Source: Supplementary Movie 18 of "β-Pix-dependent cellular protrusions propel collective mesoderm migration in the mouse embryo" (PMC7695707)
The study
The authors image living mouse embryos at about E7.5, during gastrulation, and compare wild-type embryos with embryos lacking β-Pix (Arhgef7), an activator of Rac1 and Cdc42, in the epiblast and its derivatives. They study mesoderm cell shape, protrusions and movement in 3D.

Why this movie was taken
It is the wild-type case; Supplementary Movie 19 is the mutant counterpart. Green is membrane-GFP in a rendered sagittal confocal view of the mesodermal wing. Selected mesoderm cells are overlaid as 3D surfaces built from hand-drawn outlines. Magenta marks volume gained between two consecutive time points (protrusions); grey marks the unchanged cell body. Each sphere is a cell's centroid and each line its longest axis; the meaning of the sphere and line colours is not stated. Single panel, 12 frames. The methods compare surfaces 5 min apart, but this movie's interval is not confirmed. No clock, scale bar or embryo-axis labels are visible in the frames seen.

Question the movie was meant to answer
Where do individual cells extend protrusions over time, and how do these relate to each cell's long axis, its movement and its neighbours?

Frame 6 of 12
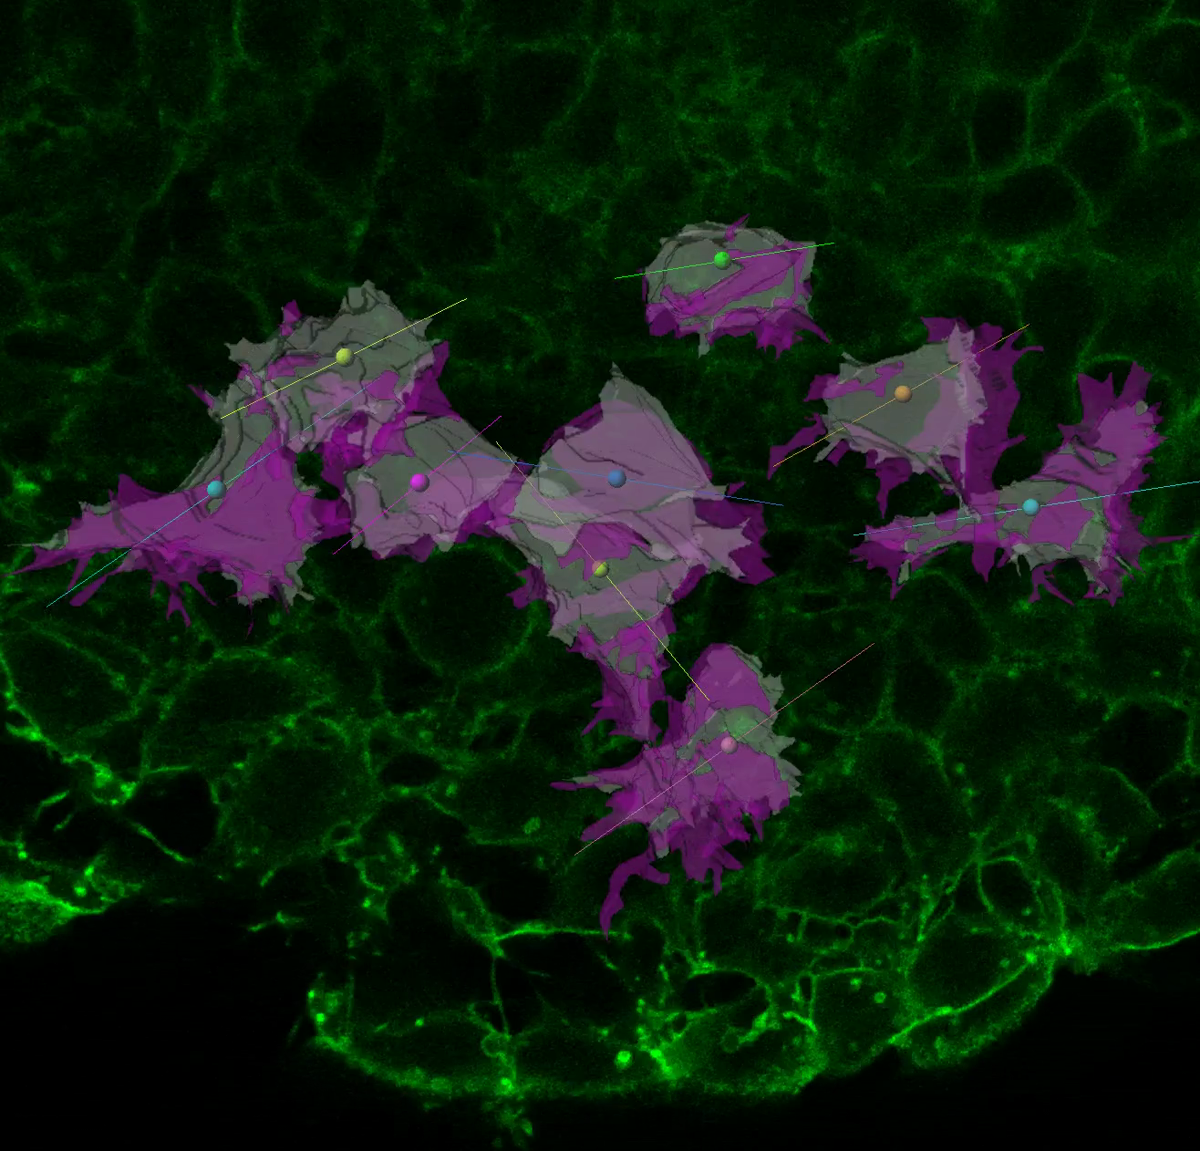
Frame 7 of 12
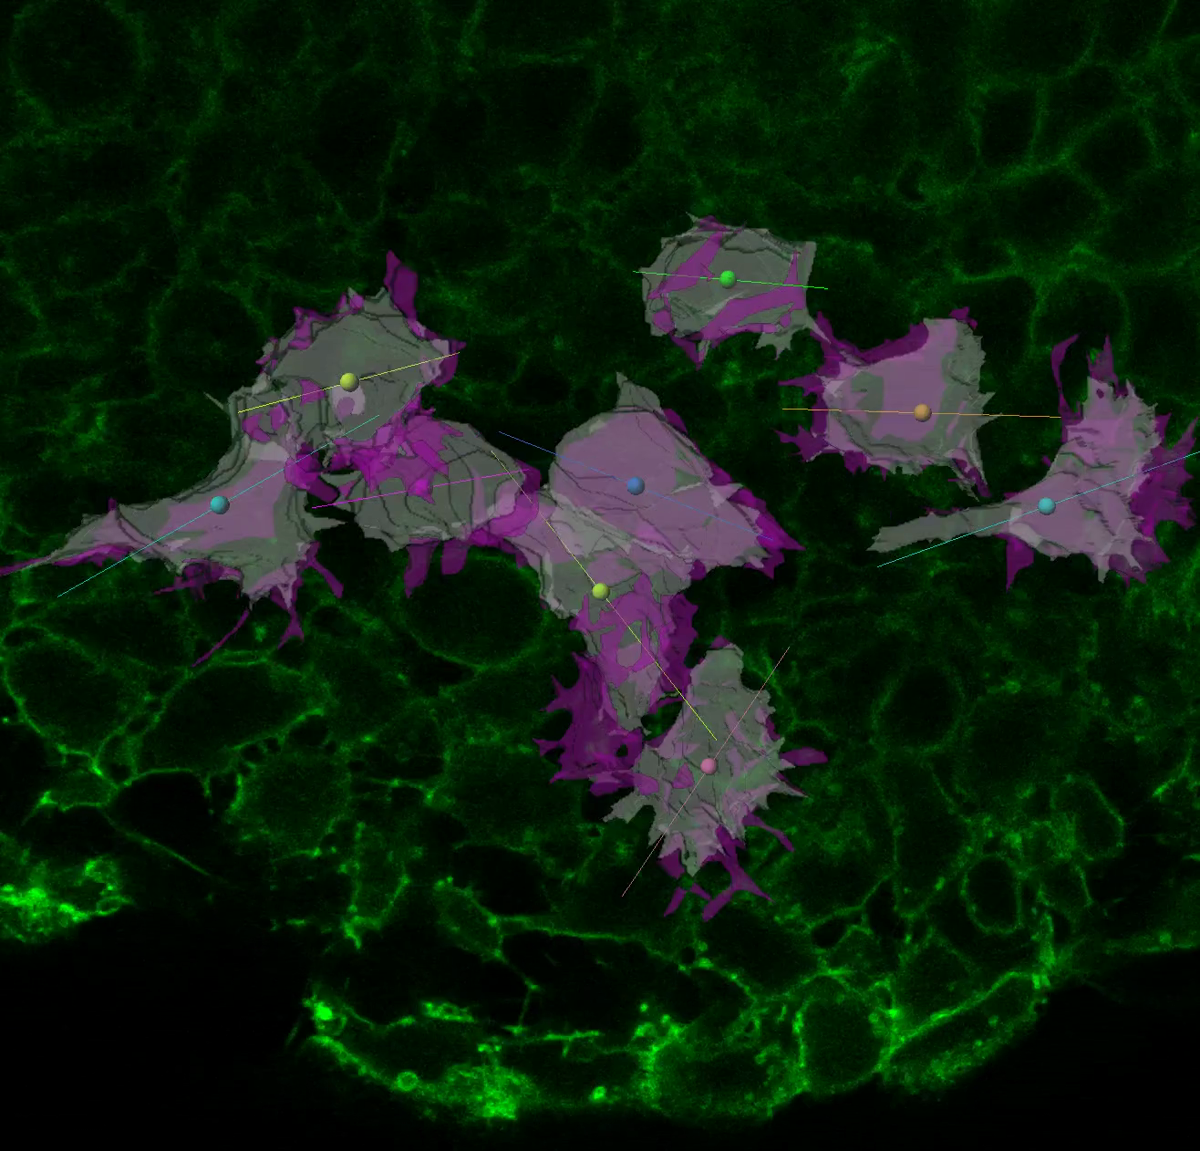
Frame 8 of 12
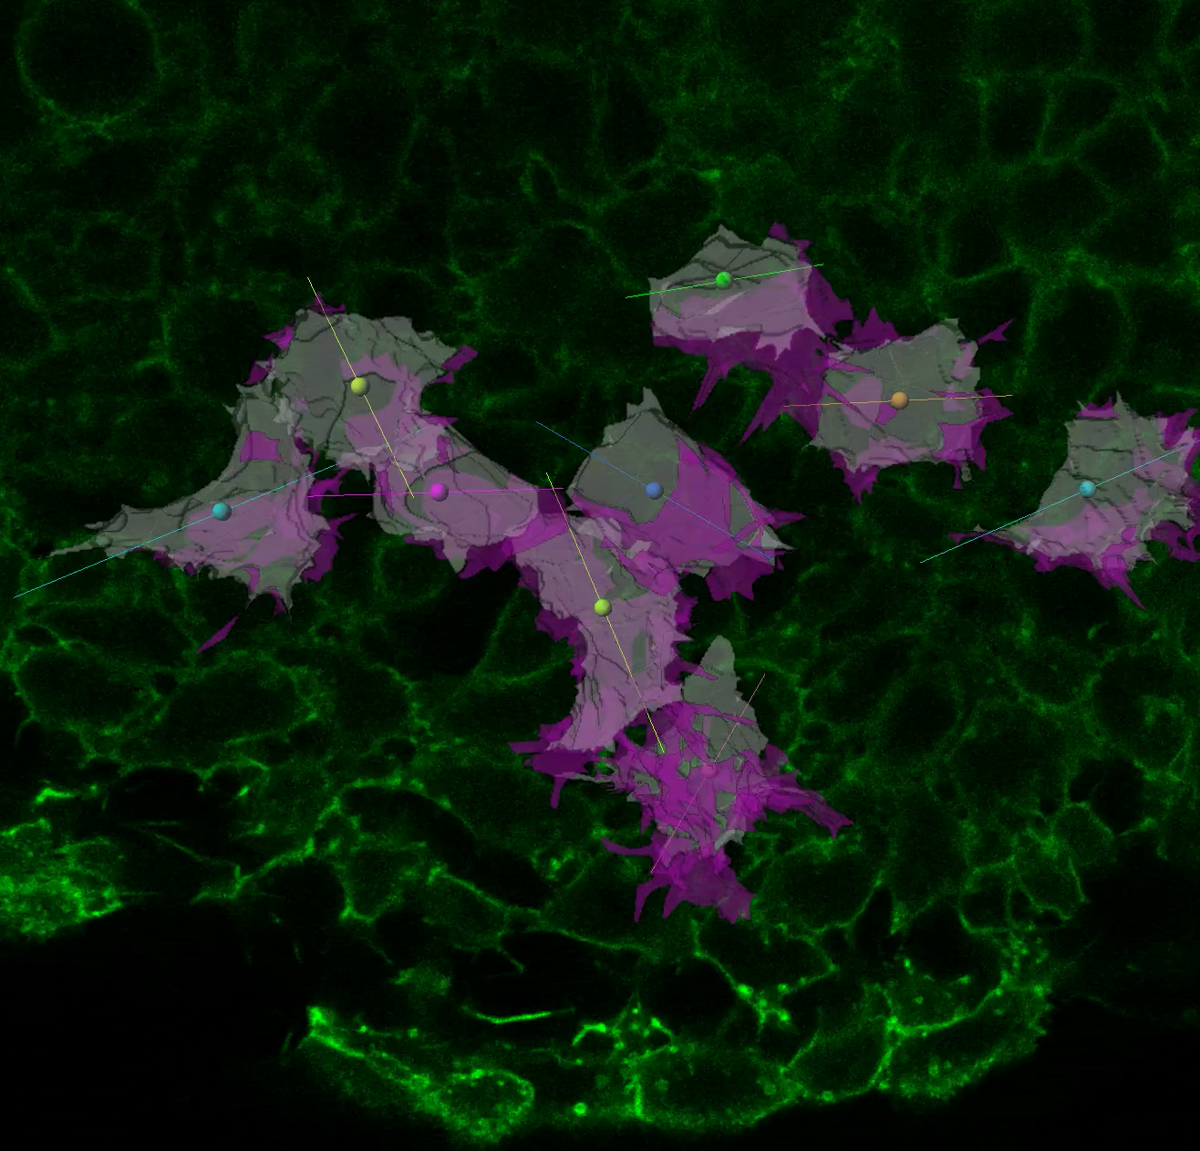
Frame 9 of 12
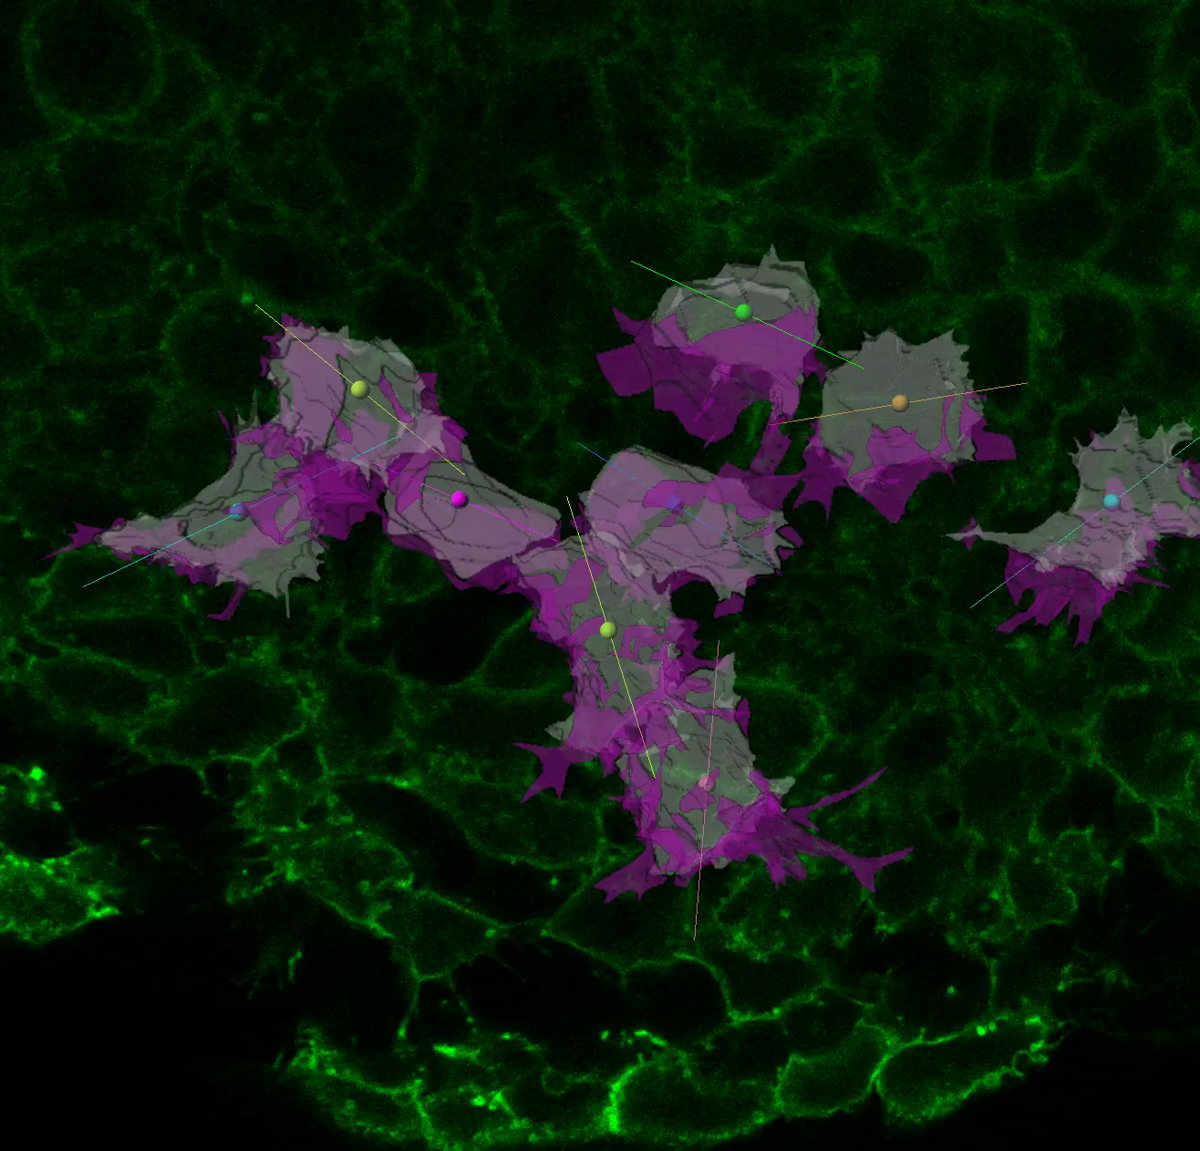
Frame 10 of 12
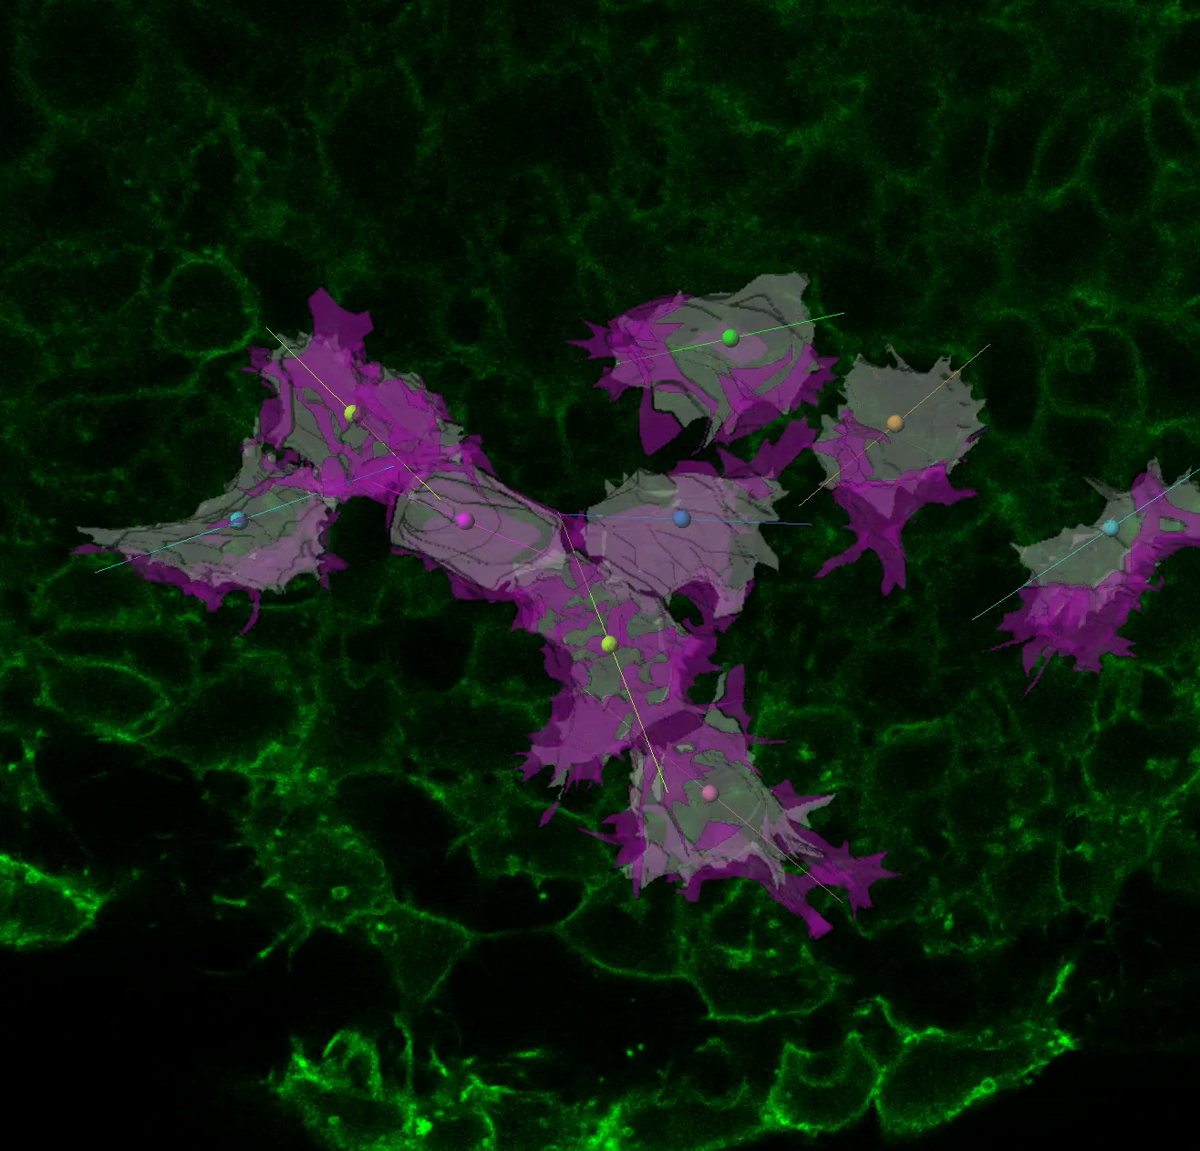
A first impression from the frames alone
A lasting three-cell meeting point lets go, and a neighbour with a quiet edge then spreads a sheet into the gap. From about frame 6 to frame 11 the ends of three central cells stay together in projection. Meanwhile the lower central cell stretches toward the outer layer, with its rear still at this point. In frame 12 its rear has pulled away and the cell is shorter and wider. The rear edge shifts several times farther than the centroid in that interval. The neighbouring cell's tip gained little here while the three met. In frame 12 it is marked as gaining a broad, smooth sheet into the vacated place. Because marked gain is what is added by the next time point, the sheet follows the detachment. Known contact inhibition of protrusion could explain this: contact keeps the edge quiet, and losing contact frees it. It also suggests the lower central cell was held by its rear while its front advanced. Both readings are inference, and there is only one event at the end of the movie.

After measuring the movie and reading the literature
Tail release and neighbour's spread share one interval
In one event in one mouse embryo, a stretched mesoderm cell pulls in its tail while a neighbour spreads, but both fall within the same 5-minute step and a cell left out of this movie overlies part of the supposed gap in projection, so the movie cannot show that letting go triggered the spread.

Three tests the finding needs cannot be run here: whether the cells touch in depth, which event comes first within five minutes, and whether it happens again. There is one event in one embryo. Movies 14 and 16 show the same cells and stop before the last shape; the mutant movie was not scored.

The movie follows outlined mesoderm cells in a wild-type mouse embryo. The first reader saw a lower cell stretch with its tail at a three-cell junction, let go in the last frame, and a neighbour then spread a sheet into the place left empty.

Much of the geometry is seen. The tail stays within 5 px of the neighbour in projection at 5 of 5 time points, t8 to t12, and the last frame shows the cell short and wide. The neighbour's gain towards the junction is its largest measured. That excess depends on the outline: with its own movement removed it is 3300 px against at most 1862, but 1920 if my hand outline shrinks 8 px. By share of cell area (0.33, with the other shift correction) it exceeds all 14 baseline intervals in two other cells, which counts against calling it wholly ordinary.

The sequence is not seen. Laid over Movie 16, each frame fits the cells at the next time point better than the current one in 29 of 30 cell-intervals. Lost volume, blue in the Methods and Supplementary Fig. 5, is not drawn. The last frame should therefore show t13, by extension, as no t13 surface is available. At t12 the tail is still at the junction. Tail loss and sheet then share one interval. Over it the rear moved about 48 px and the centroid about 34, not several-fold apart.

The place was not simply vacated. An orange cell, shown in Movie 14 and left out here, overlies about 41% of the neighbour's new area in projection; the departing cell had covered about 20%. Nor was the edge quiet: it advanced in 3 of 4 contact intervals.

The simplest account, inferred, is a leading cell retracting its tail while the follower advances and flattens; hand outlining or depth may add to the sheet. Released contact inhibition is untested. It is described in frog neural crest; the nearest paper, on live mouse mesoderm, reports no contact inhibition of locomotion and many lasting contacts.

Fig. 5c already pictures what is very probably this cell's stretching and shortening. Only a link between detachment and the neighbour's spread would be new, and this movie does not establish it. I score it low.

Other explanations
1) Contact inhibition released by detachment (the reader's reading). For: same interval, largest gain of this cell there. Against: order unresolved, 1 event, 3D contact unknown, edge advanced in 3 of 4 contact intervals, omitted cell over part of the place, and mouse mesoderm reported without contact inhibition of locomotion (that is about collision and does not exclude local inhibition of protrusion). About 10%.
2) Outlining or depth effect: projected area jumps from 12610 to 21358 px in 5 min with flat facets in a hand-drawn surface, and the excess nearly vanishes if my t13 outline shrinks 8 px. Against: area was 20102 px at t5. About 17% as main cause.
3) Neighbour or omitted cell pushes the tail off. Not tested; about 3%.
Rear tethering of the lower cell fits its elongation and shortening, but ordinary tail retraction looks the same; recoil and tension were not measured.

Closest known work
Nearest: PMC6450669 (opened), live mouse mesoderm: 16 of 24 colliding pairs stay attached for 2.5 h, 3 about 1 h, 5 part at once; no contact inhibition of locomotion; broad projections. Same tissue; the passages read do not align a neighbour's protrusion to a detachment, which is all that would be left as new, and this movie does not establish it. PMC7695707 (source, opened): same cells, tail shortening in Fig. 5c, no claim on contact release. PMC2913244 (opened): Xenopus neural crest, N-cadherin contact inhibits protrusion and Rac1, free edge protrudes; the mechanism invoked, in another cell type. PMC3877381 (not opened, abstract): cadherin-11 in neural crest contact inhibition.

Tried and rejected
Automatic sphere detection failed in most frames, so centroids were read by eye and fitted (2.6 px affine, 1.7 px projective). The blue-cell masks picked the wrong object at some time points and the first magenta-cell mask in a check was unstable; neither supports a claim about gain. The yellow tail's zero overlap with the magenta cell in a check comes from splitting masks by colour. Using the all-cell silhouette of frame 12 to test detachment was uninformative because neighbours overlap. A supplement page 8 could not be shown. Movie 19 repeats its first images and was not scored. Green signal under the overlay could not be read.

